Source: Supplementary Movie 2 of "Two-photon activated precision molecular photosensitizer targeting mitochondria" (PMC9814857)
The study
The authors made fluorescent, positively charged organic dyes (quinolizinium and benzimidazolium cations), measured their one- and two-photon optical properties, and tested how they stain live cultured HEK 293T cells and how stained cells respond to light.

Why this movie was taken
To follow cells stained with one of the dyes, the quinolizinium Q2, over time under 800 nm femtosecond (two-photon) laser scanning. Q2 is the dye viewed and is used here as the mitochondrial label. Single channel, one panel, false colour from dark red through yellow to white; blue pixels are probably saturated ones (not stated). The matching figure used 1.8 µM Q2, 8 mW, about 5 min, a 63x water objective and emission at 500-700 nm; it is likely, but not stated, that these settings apply here. The text gives 800 nm for this movie and 458 nm for Movie 1, but the supplement lists 800 nm for both. Printed clock 0 to about 298 s; scale bar 25 µm.

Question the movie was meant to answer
Do the shape, distribution or brightness of the Q2-labelled structures change during continued laser scanning, and if so, when and where?

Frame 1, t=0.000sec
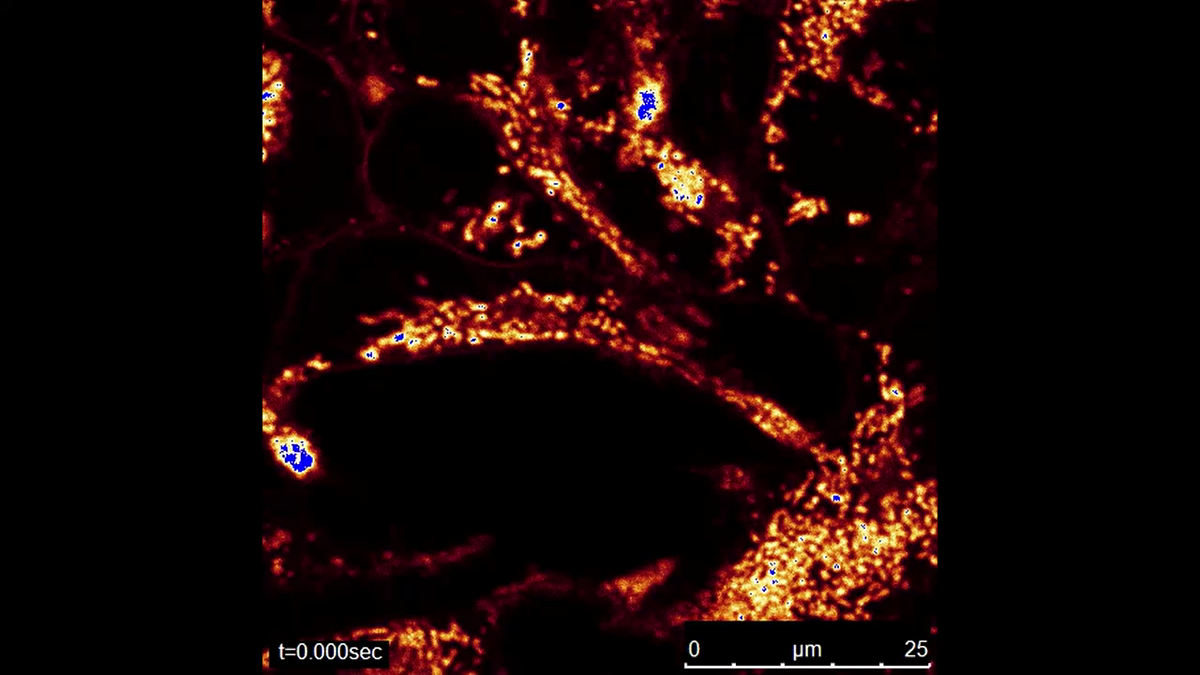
The mitochondria of living HEK 293T cells are holding Q2, so the label marks where this cation has accumulated. Respiring mitochondria pump protons out across the inner membrane, and the resulting negative-inside potential, which helps drive ATP synthesis, attracts lipophilic cations from the cytosol. Q2 probably enters this way, although binding to membranes may also help retain it.

At the start, the mitochondria are sharply resolved as separate granules and short rods, mostly under a micrometre wide. They line up in files along narrow strips of cytoplasm and crowd together in the cell at the lower right. The rounded dark areas among them are probably nuclei, which hold little dye, while the largest dark area, about 45 µm across, is more likely a cell-free gap. Faint lines between cells suggest weak staining of the plasma membranes. The few saturated clumps may be dense mitochondrial clusters or dye aggregates. Overall, the strong contrast with cytosol and nuclei fits polarised mitochondria, but does not measure their potential.

The experiment asks whether exciting Q2 at 800 nm disturbs its host organelle. Photosensitised oxidation could depolarise or swell mitochondria and release dye into the cytosol or nucleus; bleaching alone should dim them without redistributing dye or changing their shape.

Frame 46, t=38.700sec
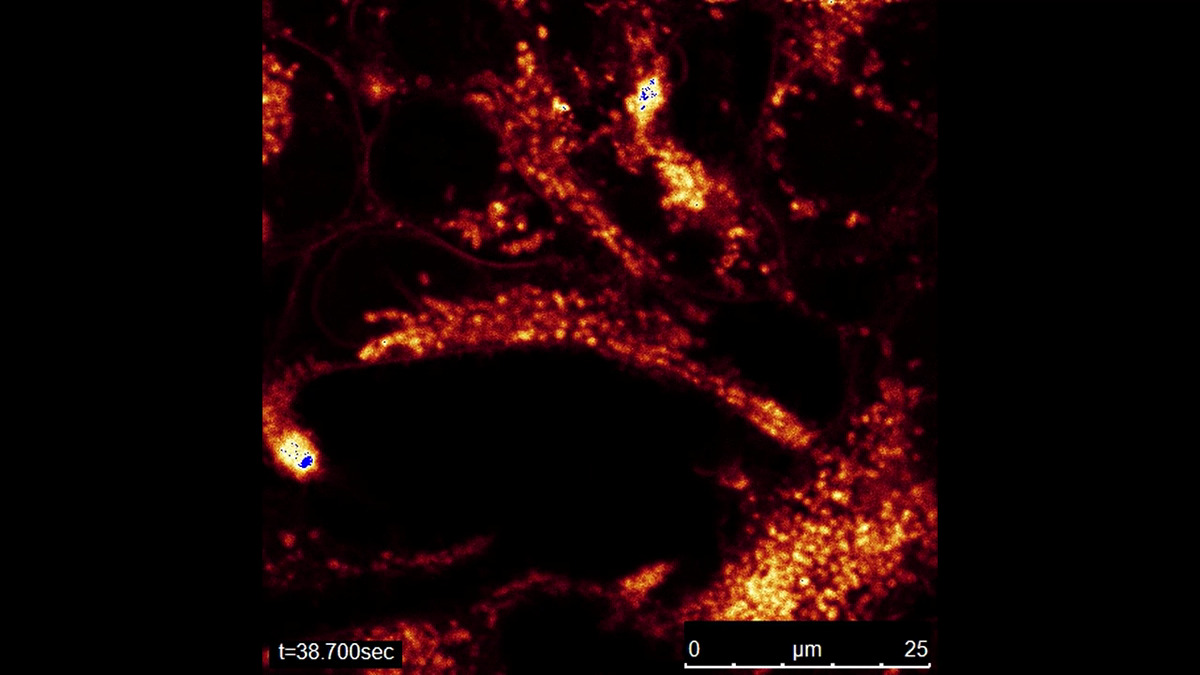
The mitochondria are losing their hold on Q2, and part of the dye is probably moving to other membranes. For about the first 15 s they change little; from roughly 18 s rods become fewer and granules stand out less, and by 38.7 s the upper central file and the middle of the cell above the gap have lost about half of their granular contrast to a haze of stained cytoplasm. The organelles stay about 0.7 µm wide, so rounding is modest and swelling is not resolved. The saturated clumps shrink but remain the brightest sites.

The gain in other membranes is local. In the cell above the gap, a faint oval contour, probably the nuclear envelope, brightens about threefold, and the plasma membrane bordering that cell brightens after about 15 s, whereas the membrane between two sparsely stained neighbours does not. Bleaching should not brighten membranes, so redistribution is the better reading, although focus drift could bring contours into view.

Light-excited Q2 probably generates reactive oxygen that damages the inner membrane; as the potential falls, the cation leaks out. Nuclear interiors remain dark, so released dye has not visibly accumulated there.

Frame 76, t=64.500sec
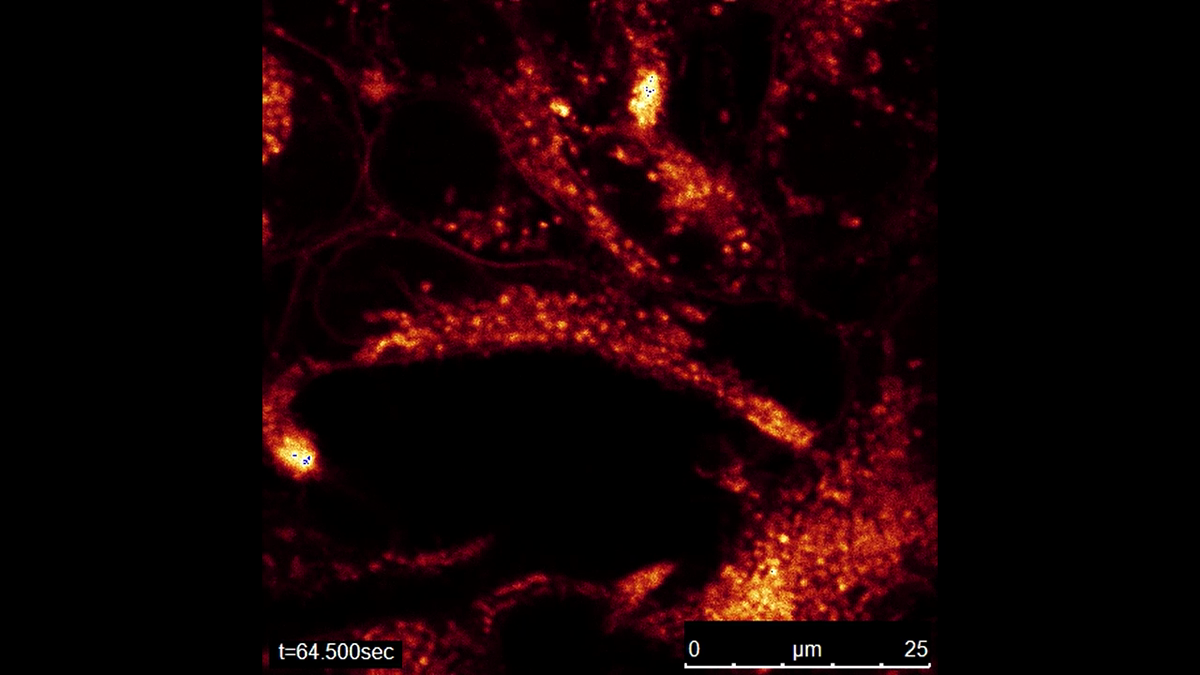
The mitochondria keep losing Q2, now more gradually and unevenly both within and between cells. In the crowded cell, granules that were still distinct at 38.7 s merge into diffuse cytoplasmic signal by about 59 s on the side away from the gap, while the side facing the gap stays granular. The middle of the cell above the gap loses contrast over the same period, but its tapering end toward the crowded cell keeps nearly all its brightness. The dense cluster below the upper saturated clump dims and blurs. In the small group beside the central file, a short rod breaks into beads and then largely fades, which suggests fragmentation, although movement out of the plane is possible.

Membrane lines and many granules stay sharp, so defocus of the whole field is unlikely. Differences within one cell suggest that local dye load, light dose or organelle packing matters, not only a cell's overall antioxidant capacity. The haze suggests that leaked Q2 is binding cytoplasmic membranes, while bleaching may add to the dimming.

The probable nuclear envelope gains a little more, and a trace of signal enters the nuclear area of the cell above the gap; the other nuclear interiors barely change, so release into nuclei is slight at most.

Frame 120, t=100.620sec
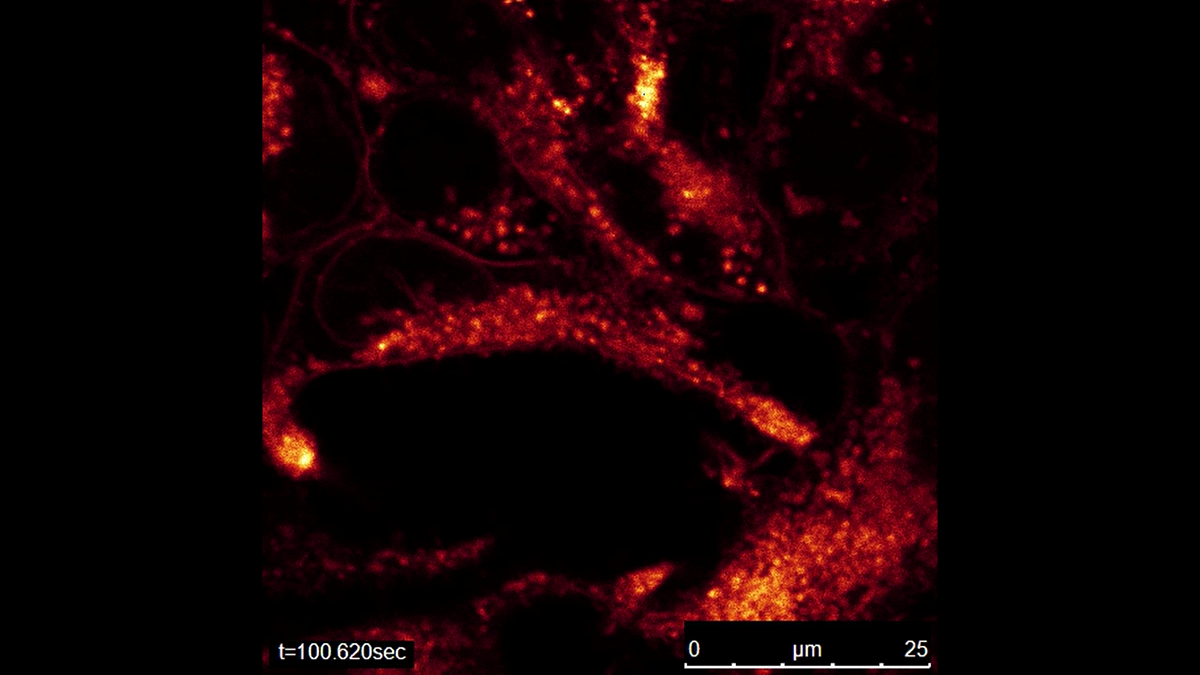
The mitochondria continue to release Q2, but more slowly, because the regions that failed early have little concentrated dye left to lose. The cell above the gap, already partly collapsed at 64.5 s, blends further into diffuse cytoplasmic signal along its middle, while its tapering end stays almost as bright as at the start. The dense cluster, well into its collapse by 64.5 s, loses most of its remaining granular texture. The clumps lose nearly all their saturation, and the upper one resolves into granules, so it is more likely packed organelles than a solid dye aggregate.

At the far edge of the cell containing that cluster, and beside the central file, separate round granules stay sharp. They may be swollen mitochondria that still retain dye, or other compartments such as lysosomes; their brightness alone does not show that they are polarised.

Between the tapering end and a forked process at the crowded cell's edge, a thin strand a few micrometres long becomes visible from about 75 s and keeps brightening. It is probably a membrane extension taking up released dye or moving into focus. The plasma membrane beside the gap and the probable nuclear envelope also gain slightly. Nuclear interiors still look dark.

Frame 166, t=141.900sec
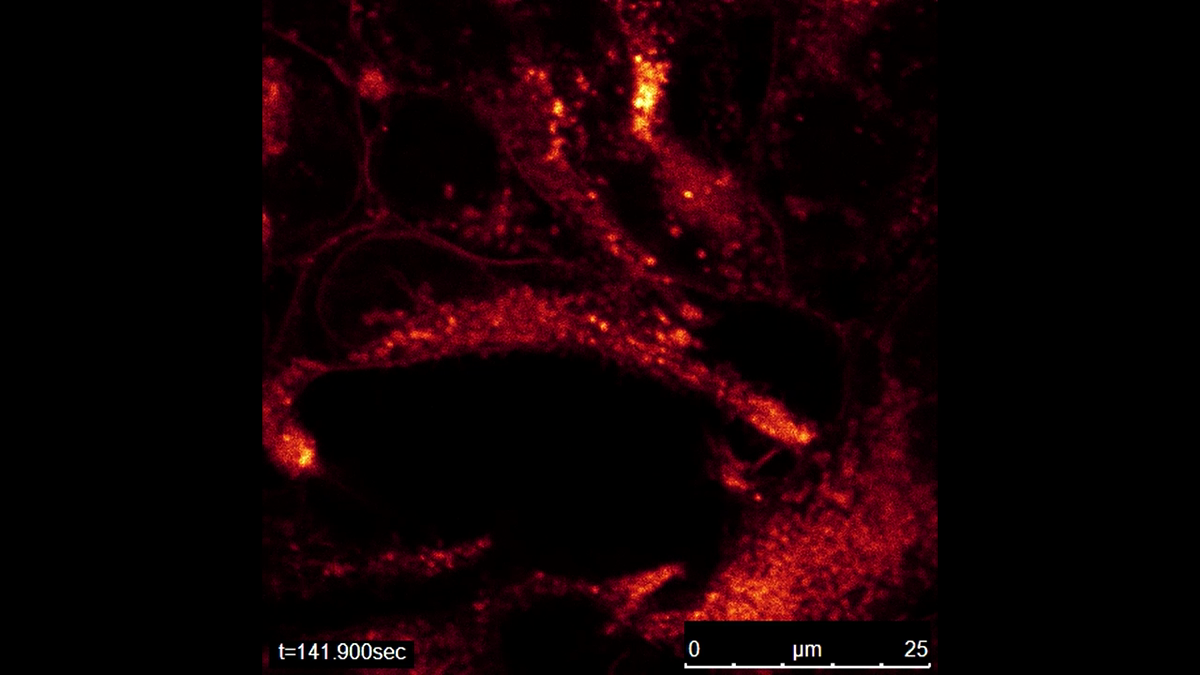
The mitochondria keep losing Q2 in most places, but a few sites now brighten. The round granules at the far edge of the cell with the dense cluster become fainter from about 113 s; some persist in place while others appear or vanish between frames, so dye loss and movement out of the plane both remain possible. Granules beside the central file dim and blur. The crowded cell dims further, becoming nearly uniform away from the gap but keeping some grain on the side facing it. In contrast, the tapering end of the cell above the gap begins a clear decline only near the end of this interval, a delay within one cell of more than a minute.

Against the trend, a row of granules along the upper central file and a small group in the right part of the cell above the gap brighten from about 115-120 s. Bleaching cannot explain that. They may be still-polarised mitochondria or lysosomes taking up released Q2, or crowded dye becoming less self-quenched, but organelles moving into the focal plane would look similar.

The thin strand beside the crowded cell reaches a plateau. Plasma membranes show no clear further gain and nuclear interiors still look dark, so leaked dye probably stays largely bound to cytoplasmic membranes.

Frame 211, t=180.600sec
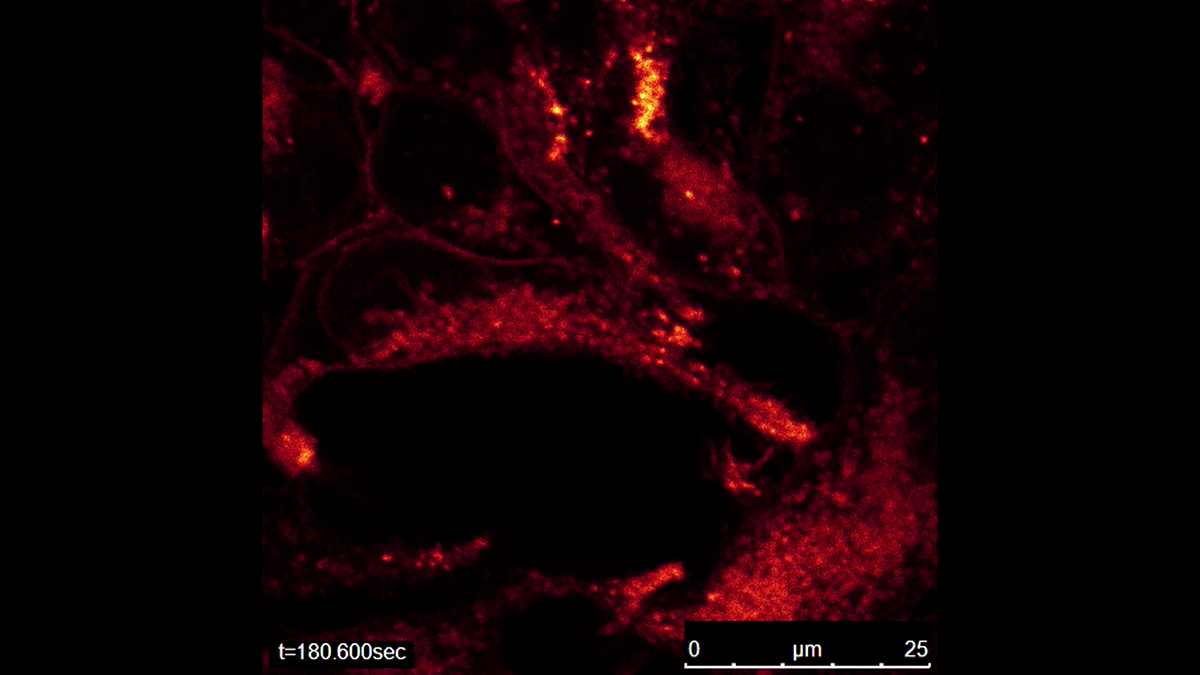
Most granular mitochondria are running out of concentrated Q2, so release slows, while one late-brightening group peaks and then begins to lose dye. Along the lower stretch of the central file, granules that were distinct at 141.9 s fade singly, and by about 168 s little but stippled cytoplasm remains. Granules in the left part of the cell above the gap blend into even haze by 180.6 s, and its tapering end, which had held dye longest, now dims by about a fifth. The upper saturated clump dims slightly and looks more granular; the clump at the gap's left end fades faster.

The group in the right part of the cell above the gap keeps brightening to a peak at about 165-173 s, then drops by nearly a third by 180.6 s. Such a rise and fall would fit mitochondria taking up leaked dye, or losing self-quenching, before they too fail, although passage through the focal plane is not excluded. The row along the upper central file stays bright and fluctuates.

A few isolated round granules remain sharp, so the focal plane is still good. Membrane lines persist, so the plasma membranes give no sign of gross failure, though this dye does not test their permeability. Nuclear interiors look dark, with only a faint trace of signal in the cell above the gap.

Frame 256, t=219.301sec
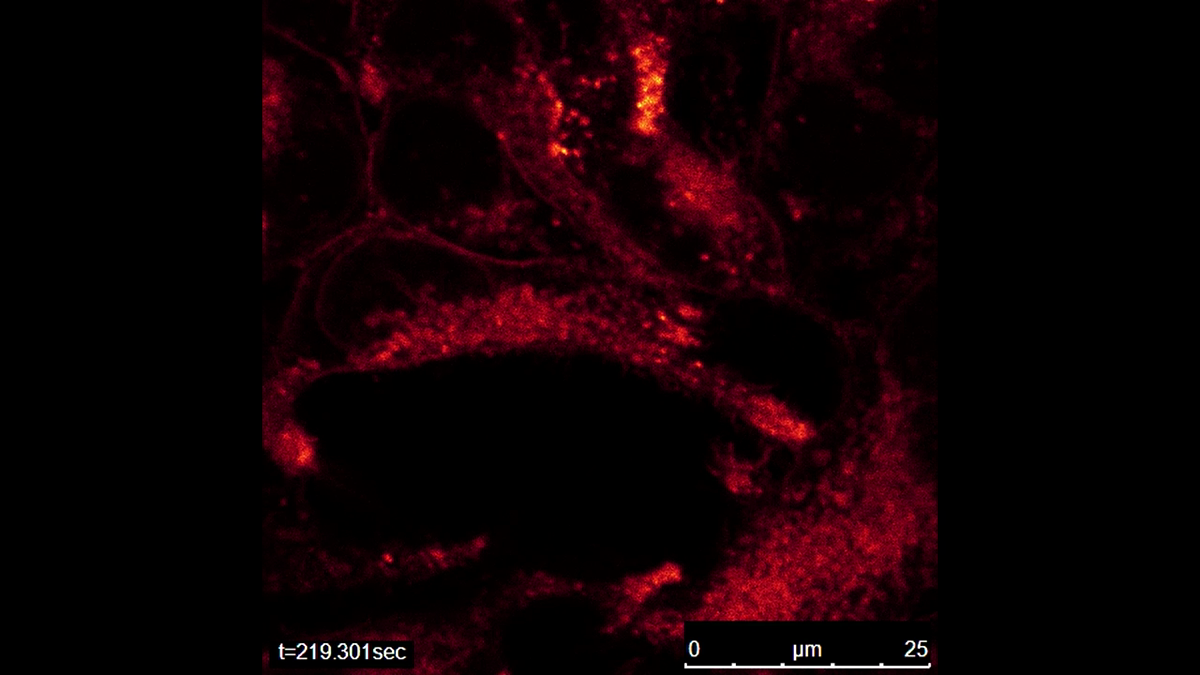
The last bright Q2-retaining sites are now weakening too, so release is spreading to the holdouts while the rest of the cytoplasm changes little. The row along the upper central file dims mainly between about 185 and 200 s. The group in the right part of the cell above the gap continues the fall that began before 180.6 s, then levels off near 204 s, and that cell's tapering end keeps dimming. The clump at the gap's left end loses its brightest core. These sites were therefore probably late-failing mitochondria or slowly bleaching deposits, rather than stable stores.

Beside the dimming row, small round granules become somewhat more numerous from about 199 s and shift position between frames, forming short chains by 219 s. At the far edge of the cell with the dense cluster, two or three round granules also brighten, mostly before about 200 s, and drift before dimming again. Both sets could be motile lysosomes or endosomes, or mitochondrial fragments; movement into the focal plane would explain them as well as new dye uptake.

Membrane lines and the probable nuclear envelope persist. Nuclear interiors still look dark, so even late in the scan the dye shows little nuclear accumulation.

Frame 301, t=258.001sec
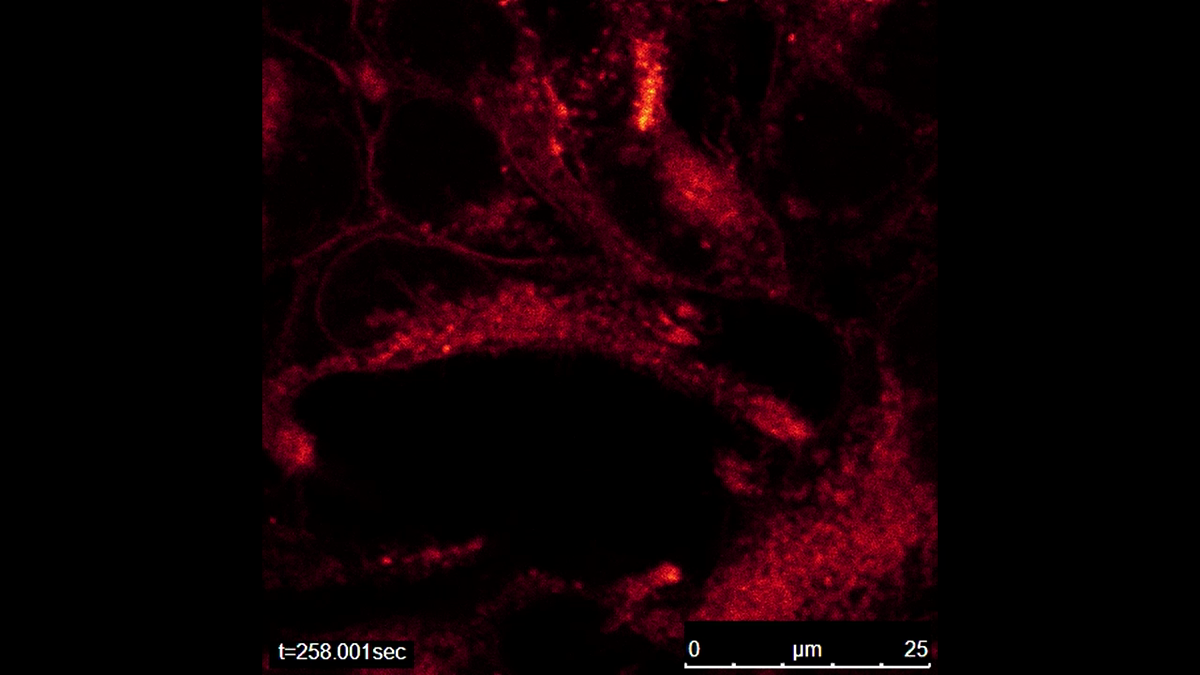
The cells are losing most of their remaining bright punctate Q2, while the diffuse cytoplasmic stain barely changes, so the redistribution is near its end. The granules beside the upper central file, still in short chains at 219 s, dim mainly between about 232 and 250 s, but a similar number of small spots keeps moving there. Their earlier rise in brightness was therefore transient, which argues against lasting dye uptake. The file's own row weakens to a few spots along the cell edge. In the right part of the cell above the gap, small granules fade and leave a few blurred patches, and the round ones at the far edge of the cell with the dense cluster are nearly gone.

The upper clump narrows but stays brightest. Fine curved lines, perhaps membrane folds or thin protrusions, appear beside that cluster, so cell movement or focus drift may contribute to these losses alongside leakage and bleaching. Membrane contours persist and nuclear interiors still look dark, so the leaked dye appears mostly bound outside the nucleus.

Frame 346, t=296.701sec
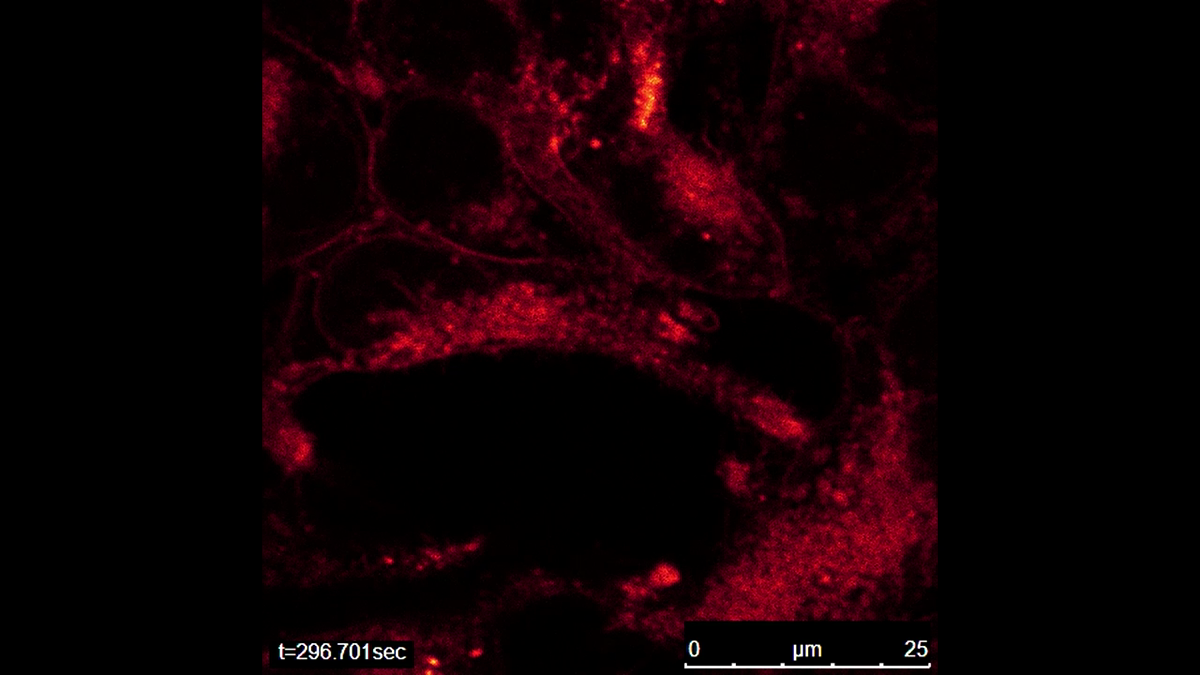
The cells have reached a near-plateau: most mitochondria have already lost their concentrated Q2, and the dye left in cytoplasm and membranes changes little. The crowded cell, the dense cluster and the cell above the gap keep almost the same haze through nearly 40 s more of scanning. Bleaching of this pool therefore seems slow, which makes leakage a likely major cause of the earlier granule loss, although concentrated dye could bleach differently and continuing release could hide some bleaching.

What still changes is local. Beside the upper central file, small spots keep rearranging into short curved chains, and a round granule appears at about 276 s, shifts back and forth by around a micrometre and is brighter by 296.7 s. In the right part of the cell above the gap, a hollow ring about 2-3 µm across becomes clearer from about 265 s. It projects into a smaller area as dark as the large gap, so it is probably a plasma-membrane bleb with Q2 in its wall, or a vesicle. Bright granules also appear at the lower edge of the field from about 280 s. Motile endosomes or lysosomes, membrane remodelling or focus drift could explain these.

Nuclear interiors look dark to the end, with only faint signal in the cell above the gap.

